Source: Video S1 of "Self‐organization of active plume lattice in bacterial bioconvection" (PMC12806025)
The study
The authors fill closed PDMS chambers with suspensions of swimming, chemotactic Bacillus subtilis. The cells consume oxygen, creating a gradient that points upward, and they are denser than the surrounding fluid. The authors study how cell density patterns and fluid flows develop when oxygen-directed swimming is coupled to gravity.

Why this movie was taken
It is the basic description of a dense suspension (about 1.2 × 10^10 cells/mL) after filling. The cells are sinI mutants, defective in matrix production and biofilm formation, used so that motility is uniform; the exact strain for this movie is not stated. Single phase-contrast panel, on an inverted microscope at about 25 °C. The chamber is about 4 mm wide and 500 µm thick. Darker regions have higher cell density than their surroundings; the paper calls these dense regions plumes. Individual cells are not resolved. The printed clock runs from 00:00 (m:s) to 01:23:06 (h:m:s), about 18 s per distinct frame; most frames appear to be duplicated. Scale bar 500 µm.

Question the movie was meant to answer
How does the spatial distribution of cell density in the chamber behave over time after filling?

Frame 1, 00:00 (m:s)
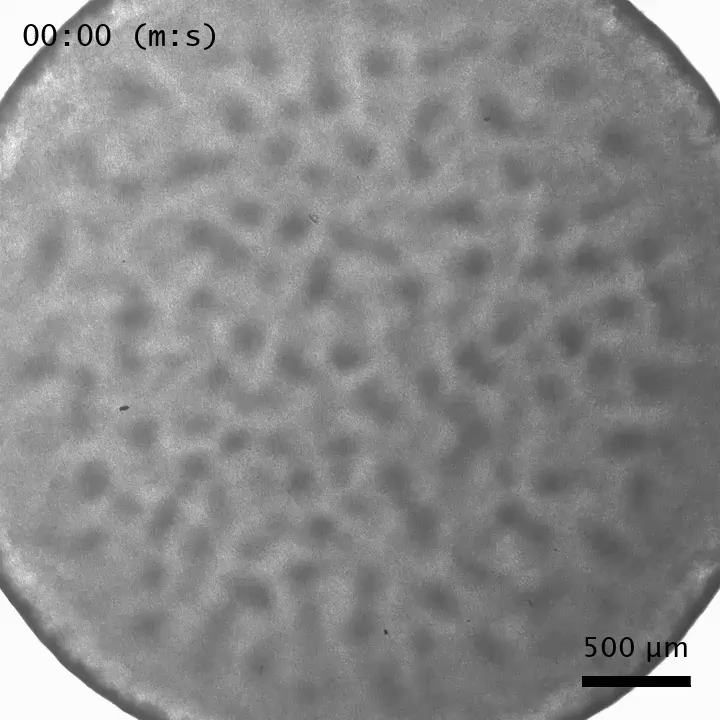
The system is a dense population of Bacillus subtilis, flagellated rods that respire oxygen and bias their run-and-tumble swimming toward more of it; in controlled gradients they climb to the highest oxygen available (PMC5516866). At about 10^10 cells/mL, their respiration outpaces resupply, so the cells create the upward oxygen gradient they then climb. Because they are denser than the fluid, cells accumulating near the top make a heavy layer over lighter suspension. In bioconvection generally, that layer overturns (PMC12423654): cell-rich fluid sinks in plumes, drawing fluid and dissolved oxygen around with it, while cells swim back up and keep the instability supplied. The sinI mutation limits matrix production, so most cells should remain motile swimmers. The movie asks whether this active, oxygen-consuming population holds a steady density pattern or reorganizes.

The suspension is already patterned at clock zero, so the instability probably developed during or soon after filling. Cells are concentrated in well over a hundred plumes, roughly 150–200 µm across and mostly 250–300 µm from their neighbours, a little over half the chamber depth. The view is presumably along gravity, so sinking columns would appear end-on as rounded spots. Other dense regions are elongated or joined, without regular order, which could mean plumes are merging, splitting or drifting; a single frame cannot show which, nor the flow itself.

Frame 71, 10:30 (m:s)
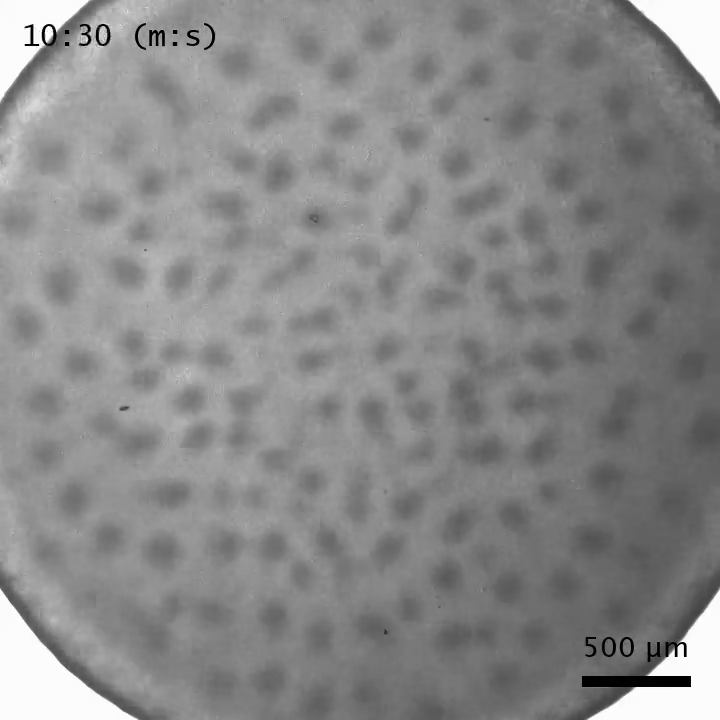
The population keeps convecting and settles from an irregular, partly branched pattern into a field of mostly separate, rounded plumes. Most of this change happens in the first five minutes: elongated dense bands, some running inward from the chamber edge, give way to compact plumes. Disturbance left by filling has probably died away, letting cell-rich fluid gather into sinking columns with returning fluid between them.

The plumes are about as numerous as at the start, roughly 130 in view, but more compact and more evenly spread: about 150 µm across, with neighbours near 250–260 µm in the middle and 280–300 µm toward the rim. Their arrangement keeps changing while specks stuck to the chamber stay put, and most plumes can be followed for only a few minutes. Within those spells, neighbours do join: near 09:00 two outer plumes touch, form a bar and are one compact plume by 09:45. Others stretch or break up, and new small ones appear in the gaps, so losses and births nearly cancel. Continued patterning suggests that respiration still maintains an oxygen gradient and that swimming still resupplies the heavy upper layer; cells that stopped swimming would be expected to settle and the plumes to fade.

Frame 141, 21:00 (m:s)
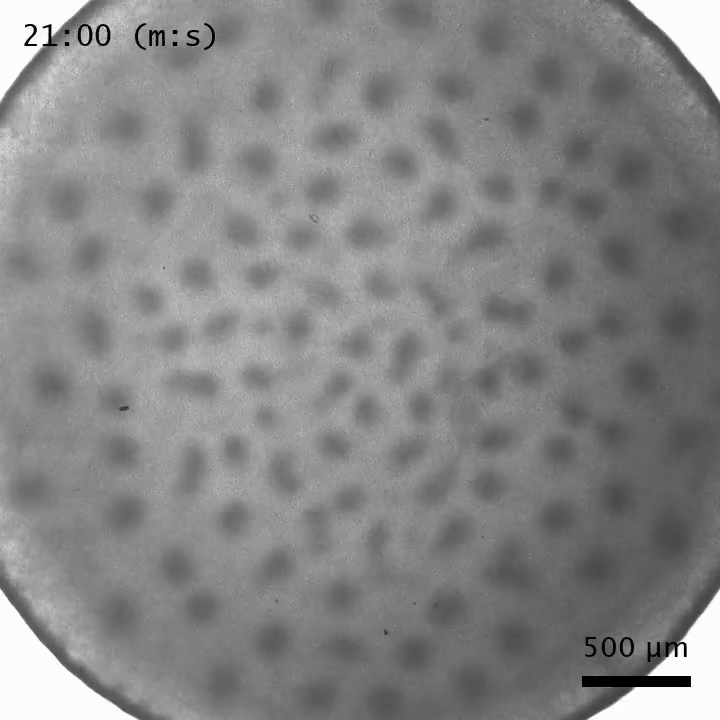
The population keeps convecting, but its pattern is slowly coarsening. By 21:00 the plumes are fewer, roughly 110 in view against 130, rounder and better separated, about 300–350 µm apart in the outer zone and nearer 250–280 µm in the middle, where packing remains tighter. The change is gradual, and plumes repeatedly appear as bars, pairs or short tails before the field looks different again, so the convection is not frozen.

Merging accounts for at least part of the falling number. Near the wall, two plumes touch at about 14:15, draw into a bar and are one plume by 15:00; another pair goes the same way between 18:54 and 20:00. Small new plumes appear meanwhile, and a long radial band near 15:45 breaks up rather than condensing, so the loss is a net result of opposing events.

Many remaining plumes look denser and slightly broader, so cells are probably being gathered into fewer sinking columns rather than settling out. Why the preferred spacing grows is not visible. Respiration may be reshaping the oxygen gradient, or swimming may be changing, altering the thickness and resupply of the heavy upper layer. The centre–rim difference suggests that oxygen supply, depth or wall effects vary across the chamber.

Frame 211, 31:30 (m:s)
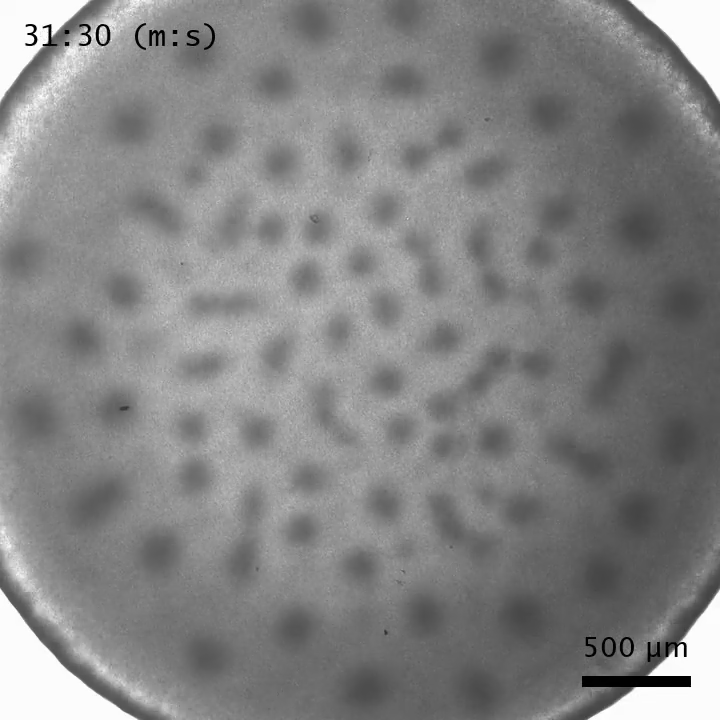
The population continues to coarsen everywhere, but faster in the outer zone, so the difference between rim and middle reaches its widest. Near the wall, plumes have become fewer and broader, roughly 200 µm across and commonly 350–450 µm apart; central plumes stay near 150 µm across, and their spacing loosens only from about 270 to 300 µm. The change is gradual.

Merging is plain in both zones. Near the wall, three plumes line up by about 22:00, join into a bar roughly 500 µm long and leave one broad plume by 24:54. In the middle, pairs go from touching to one compact plume within about half a minute. The reverse also occurs: one curved central band separates into spots near 30:30. Joining outpaces division and birth, so the number falls from roughly 110 to the mid-80s. This turnover, without general fading, argues that most cells still swim and respire.

The suspension between the plumes also darkens in the outer zone on every side, while the middle brightens slightly. Cells may be collecting there, perhaps drawn by oxygen entering through gas-permeable PDMS, and a thicker dense layer could favour wider plumes. The fixed side-to-side shading is probably illumination, but that alone would not make a ring that deepens with time; net outward migration remains a guess.

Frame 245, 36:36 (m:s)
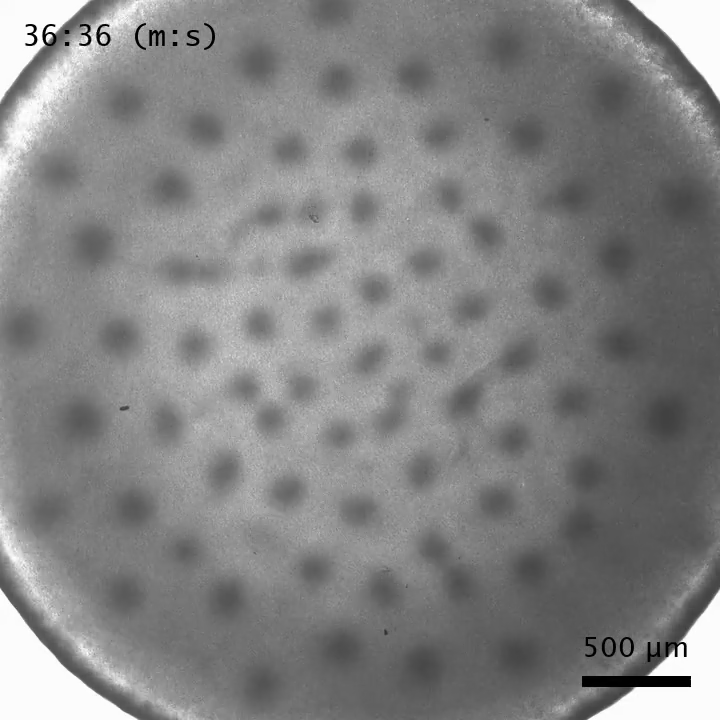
The population keeps convecting and coarsens in both zones at about the same pace. By 36:36 the number in view has fallen from the mid-80s to just over 70; central plumes are mostly 280–370 µm apart and outer ones 350–450 µm, so the contrast between zones persists. Bars and chains of dense spots are common until about 34:30, then more plumes are compact and separate, though a few bars and pairs remain.

Neighbouring sinking columns can be seen joining. At the edge of the middle, linked dense spots straighten by 33:18 into a bar roughly 500 µm long, which shortens steadily into one compact plume by 35:15. Close by, a small plume born in a gap near 34:00 touches a stronger neighbour at 34:30 and is absorbed by about 35:30. Probably, the inflow feeding each column draws in whatever heavy patch forms next to it.

Plumes stay dark and keep changing places, so swimming and respiration probably still resupply the upper layer. The outer suspension darkens further, by a similar amount on all sides, while the centre does not; a gathering of cells away from the centre could explain this, though brightness alone does not measure cell number.

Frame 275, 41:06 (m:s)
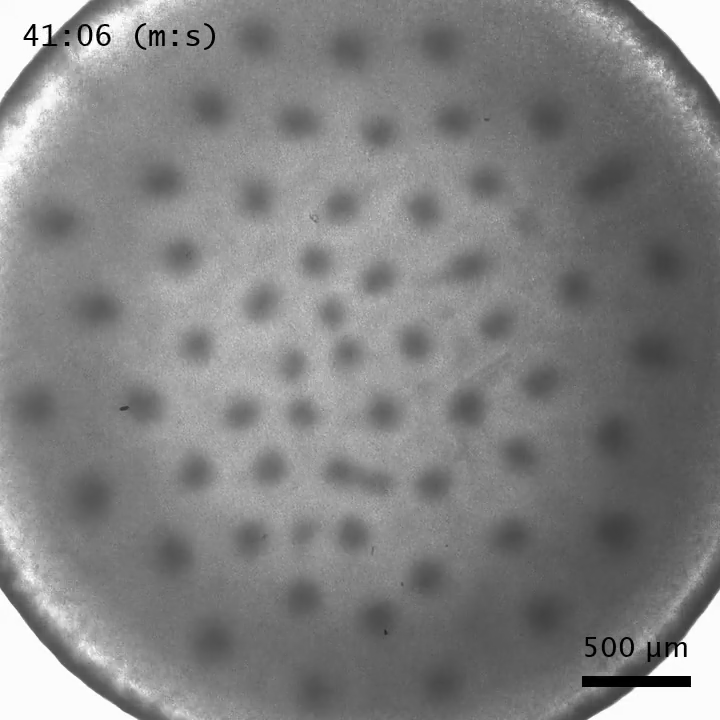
The population keeps convecting and coarsening: roughly 70 sinking columns become about 60 in four and a half minutes, now mostly 300–385 µm apart in the middle and 400–490 µm farther out.

Merging continues near the wall, where columns now move slowly enough to be followed for many minutes. Two neighbouring plumes draw into one bar and leave a single plume by 37:48, and another pair starts to do so after about 39:36; its product is still elongated at 41:06. Probably, the inflow feeding each column sweeps its neighbour in.

In the middle, several small new plumes line up, link into a bar nearly 500 µm long by 40:12 and have separated into compact spots by 40:48. Such sheets of sinking cells may break up into new plumes, so loss by merging is partly offset. One plume stays beside a line-like mark throughout, perhaps anchored by a surface defect. Plumes remain dark, consistent with continued swimming and respiration.

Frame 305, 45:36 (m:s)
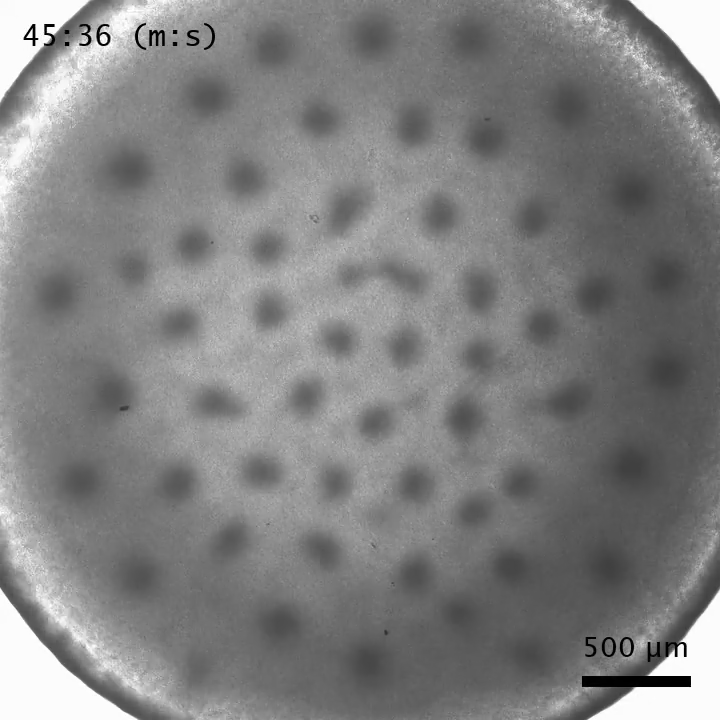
The population is still convecting, now at a slow balance of plume birth and merging that tips toward loss: about 60 sinking columns become about 55, mostly 330–415 µm apart in the middle and 400–510 µm farther out.

Merging is frequent in the middle. Two neighbours draw into a bar by 41:42 and leave one compact plume by 42:18, and the paired plume present at 41:06 also condenses into one, so joined plumes may either condense or break up. Fresh, faint plumes appear in the gaps, and several are soon joined to a stronger neighbour. Probably, cells collecting in the upper layer between distant columns start a new descent, then the established column's inflow captures it. This would keep spacing near a preferred value.

Three linked dense spots and other elongated plumes at 45:36 show that rearrangement continues. The plumes remain dark, consistent with continued swimming and respiration.

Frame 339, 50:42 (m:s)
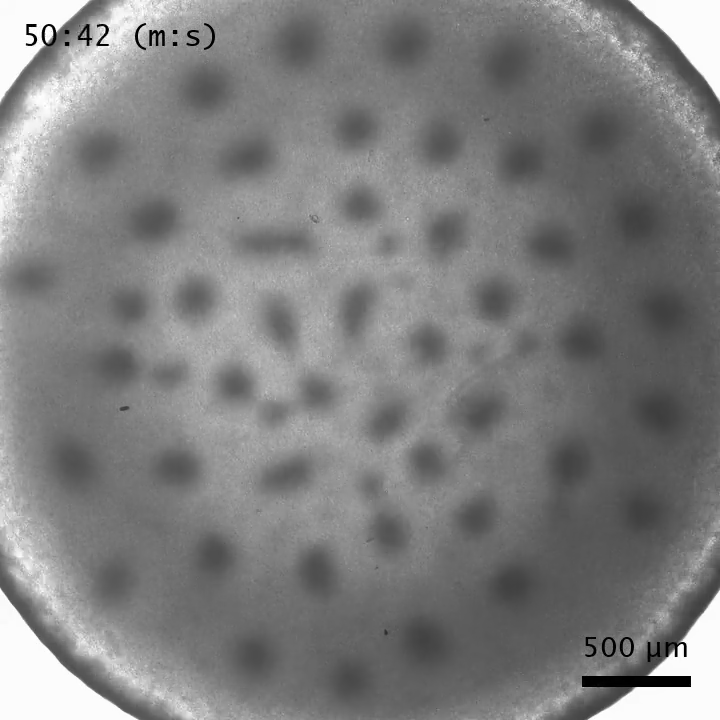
The population keeps convecting, and plumes are still lost faster than they become established. About 55 sinking columns become roughly 45 well-formed ones plus half a dozen small, faint newcomers, with 330–400 µm common in the middle and 450–550 µm near the wall.

Several mergers can be followed in the middle. The linked spots from 45:36 draw into one bar by 46:30, then apparently take in a neighbour around 48:09. Two other plumes approach over two to three minutes and form one elongated column by 50:42. A small plume appearing at 47:15 is joined to a stronger one by 48:09 and compact by 49:03, supporting the capture idea. Mutual inflow probably accelerates the final approach.

Near the wall, one plume seems to fade by 49:48 without visibly merging, so loss probably has a second route: a column losing its supply of cells. Fresh plumes in the gaps suggest that upswimming still reloads the upper layer.

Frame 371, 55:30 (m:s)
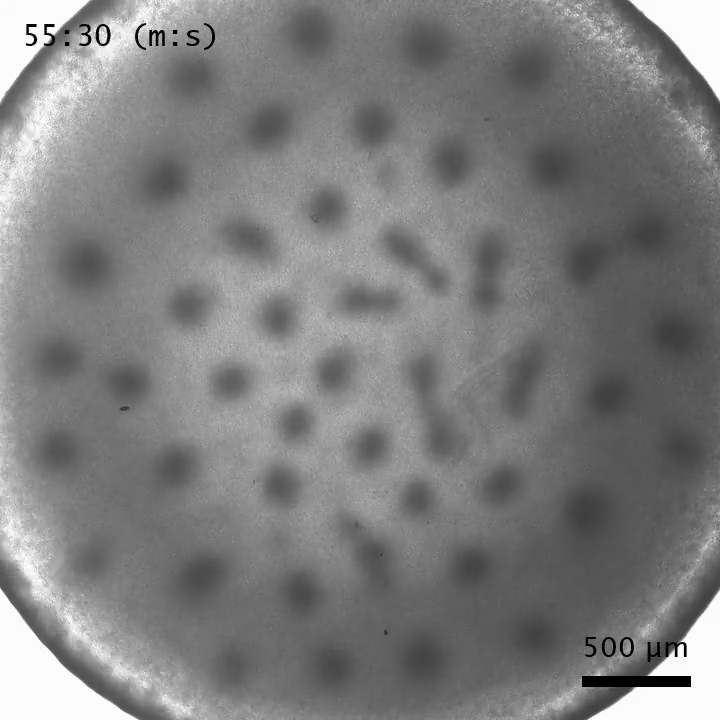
The population is still convecting, but coarsening has nearly stalled: about 45 well-formed sinking columns remain, with turnover continuing fastest in the middle.

Capture of newcomers explains much of that turnover. Two small plumes in the upper middle are each drawn to a stronger neighbour through a bar or dumbbell and absorbed within about two minutes. Linked spots do not always become one, however. Three neighbouring plumes join into a chain by 51:27, form a longer, then branched chain by 53:51, and resolve into separate columns by 54:45. A small plume starting between these columns then is well established at 55:30, so a newcomer can survive. Probably, upswimming cells reload the upper layer faster there than the columns drain it.

Near the wall, two plumes fade without visibly merging. One dims in place, which fits starvation of a column as a second route of loss; the other dims while drifting outward to the edge of the imaged field, so moving into the wall region may have weakened it. Five or six bars and dumbbells at 55:30 show that rearrangement continues, which still requires motile, respiring cells.

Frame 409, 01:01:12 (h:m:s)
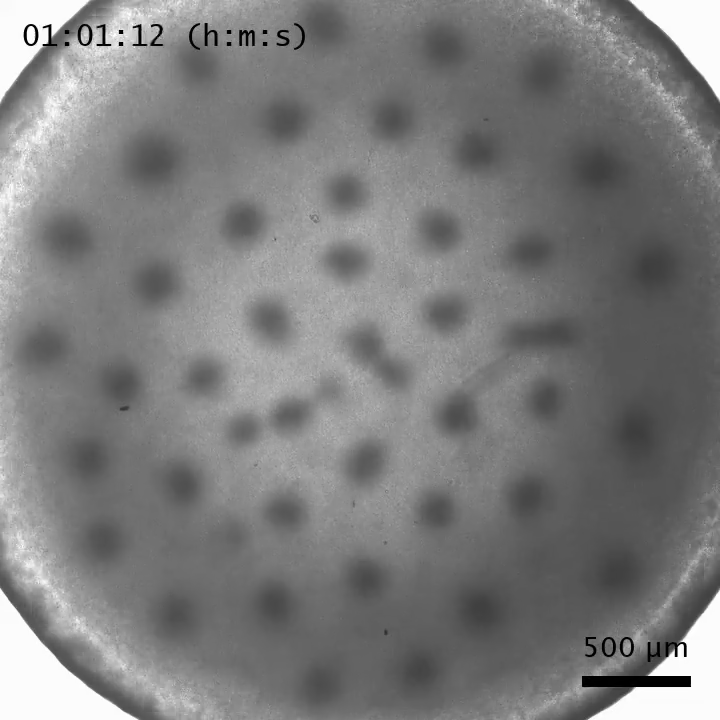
The population keeps convecting, and losses again slightly exceed gains: about 45 sinking columns become roughly 42, plus a few small newcomers, so the near-stall at 55:30 was only a pause. Spacing is now often 400–480 µm in the middle and 450–650 µm near the wall.

The time a merger takes varies widely. Some bars and dumbbells in the upper middle become compact within a minute, but another central pair forms a long bar by about 56:00 and is compact only near 59:40. Near the darker side, two plumes likewise form a long bar by 56:24 and become one around 01:00:18. Other plumes at the rim fade or leave the imaged field without joining a neighbour; fading there is probably a failing supply of cells.

One central column appears to draw in newcomers repeatedly, by 58:21, at 59:15 and again at 01:01:12, so its inflow probably intercepts cells reloading the upper layer. In a wider gap near the line-like mark, two fresh plumes join each other instead, perhaps starting a new column. Such continued births still require upswimming, respiring cells.

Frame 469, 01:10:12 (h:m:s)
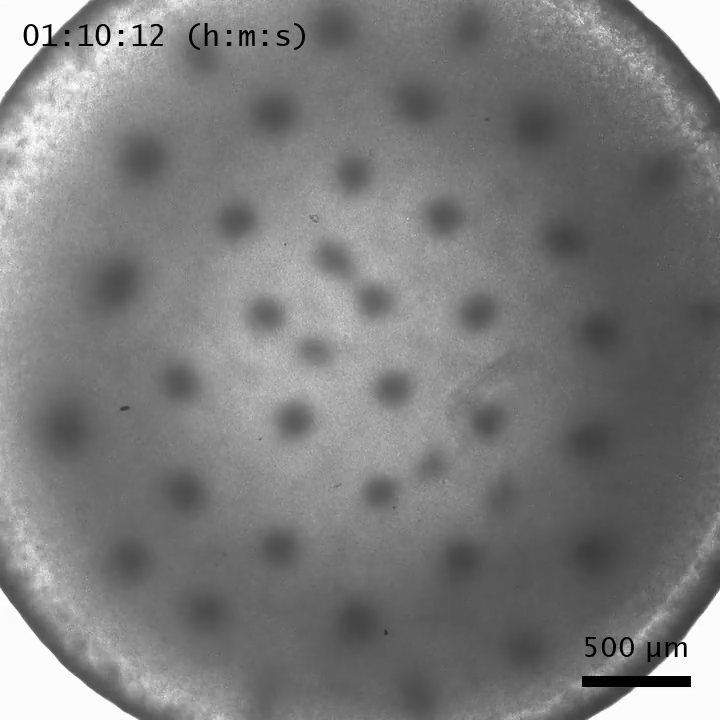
The population keeps convecting and coarsens faster than in the previous ten minutes: about 42 sinking columns become roughly 34, plus about five faint or small newcomers. Established neighbours are now often 430–500 µm apart in the middle and 500–650 µm farther out.

Three linked central spots condense into one column by about 01:04:12. Near the wall, two plumes stretch into a long bar by 01:04:48 and leave one broad column by about 01:07:30, whereas two nearby rim plumes dim as they drift outward and vanish without visibly merging, one by 01:06 and one by 01:10:12. A few other columns pass out of the imaged field, which is narrower than the chamber.

In the middle, a newcomer established by 01:04:12 is joined by a second by 01:06:00, and the pair forms a lasting compact column by 01:07:48. Probably, the wide gap let upswimming cells build up a heavy patch beyond the reach of neighbouring inflow. Another newcomer is captured by an established plume near 01:08:24.

The column beside the line-like mark absorbs a fresh plume by 01:08:42 and then sits about 130 µm away, which weakens my earlier idea that a surface defect anchors it. Continued births still imply motile, respiring cells.

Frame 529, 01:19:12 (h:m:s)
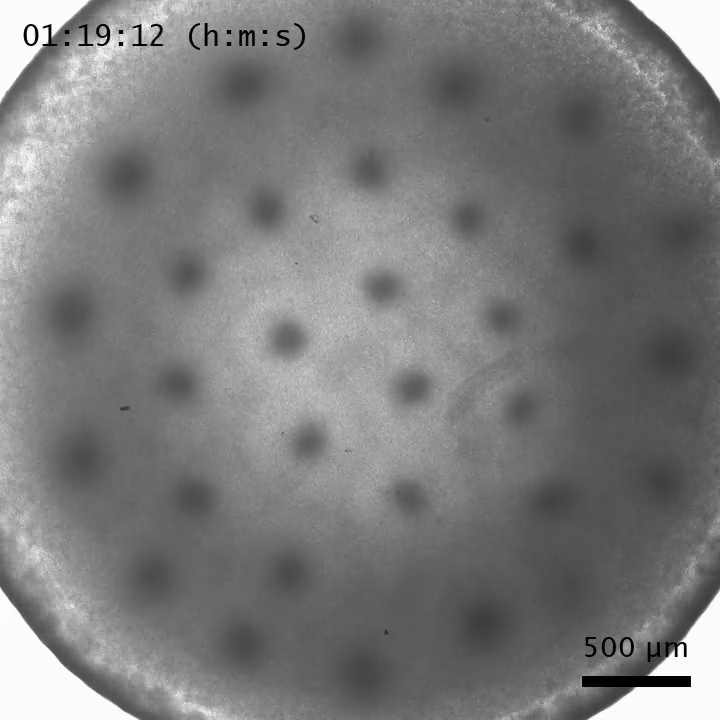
The population keeps convecting, but after a burst of mergers the middle turns unusually quiet. About 34 sinking columns become 30, plus one faint one, now mostly 480–550 µm apart in the middle and 550–670 µm farther out. Three central pairs, two probably newcomer captures, draw into bars by 01:11:42 and are compact by 01:13:12. After that, central columns mostly drift slowly, with no new one seen between them, so turnover is no longer fastest there. Probably, neighbouring inflows now sweep up upswimming cells before a fresh heavy patch can sink; slower upswimming would also reduce births.

Farther out, a new plume starts in a gap near 01:11:15 and survives. Four outer columns move 280–420 µm toward the wall, while the population as a whole shifts about 90 µm toward the darker side, so outward movement and a weak chamber-wide drift are superimposed. Outward movement widens the pattern, and it may carry some rim columns out of the imaged field, so not every one that disappears has died. Another dims almost completely. Dark, persistent columns still imply resupply by swimming cells.

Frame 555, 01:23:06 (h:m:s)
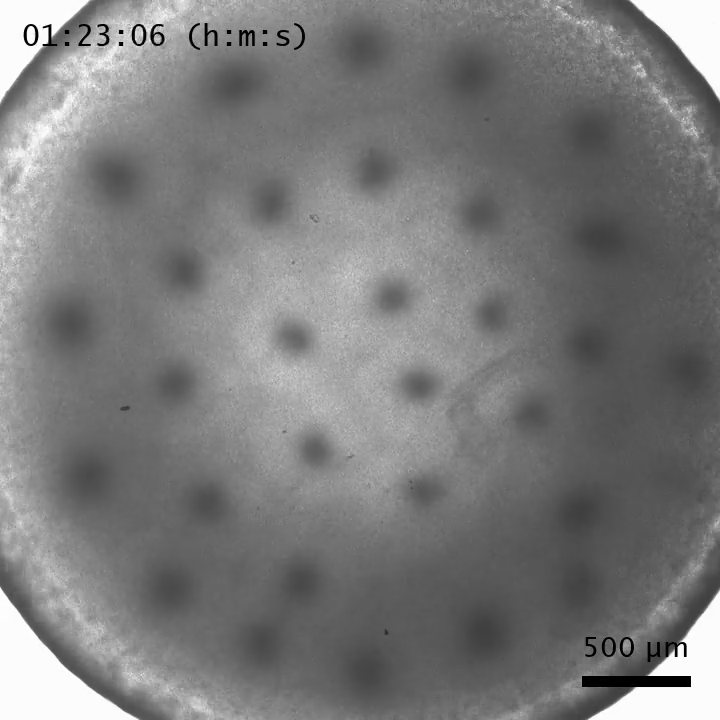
The population is still convecting when the movie ends, with births now balancing losses: about 30 well-formed sinking columns remain, about 420–560 µm apart in the middle and mostly 500–700 µm toward the wall. On the darker side, two rim plumes fade without visibly merging. A new plume starts by 01:20:06 in a gap about 800 µm wide and is well formed by the end, while the nearly lost plume from 01:19:12 darkens again, so dimming is not always terminal. Probably, upswimming cells build up a heavy patch wherever neighbouring inflows leave enough room, which fits the scarcity of births in the tighter middle.

Nearly half the columns shift by 40–120 µm toward the darker side while fixed specks stay put, and net outward movement is now small; a weak chamber-wide flow or uneven oxygen supply could cause the common drift.

Over 83 minutes, then, cell density coarsens from a fine, restless pattern into fewer, broader, slower-changing plumes, still sustained by swimming and respiration.

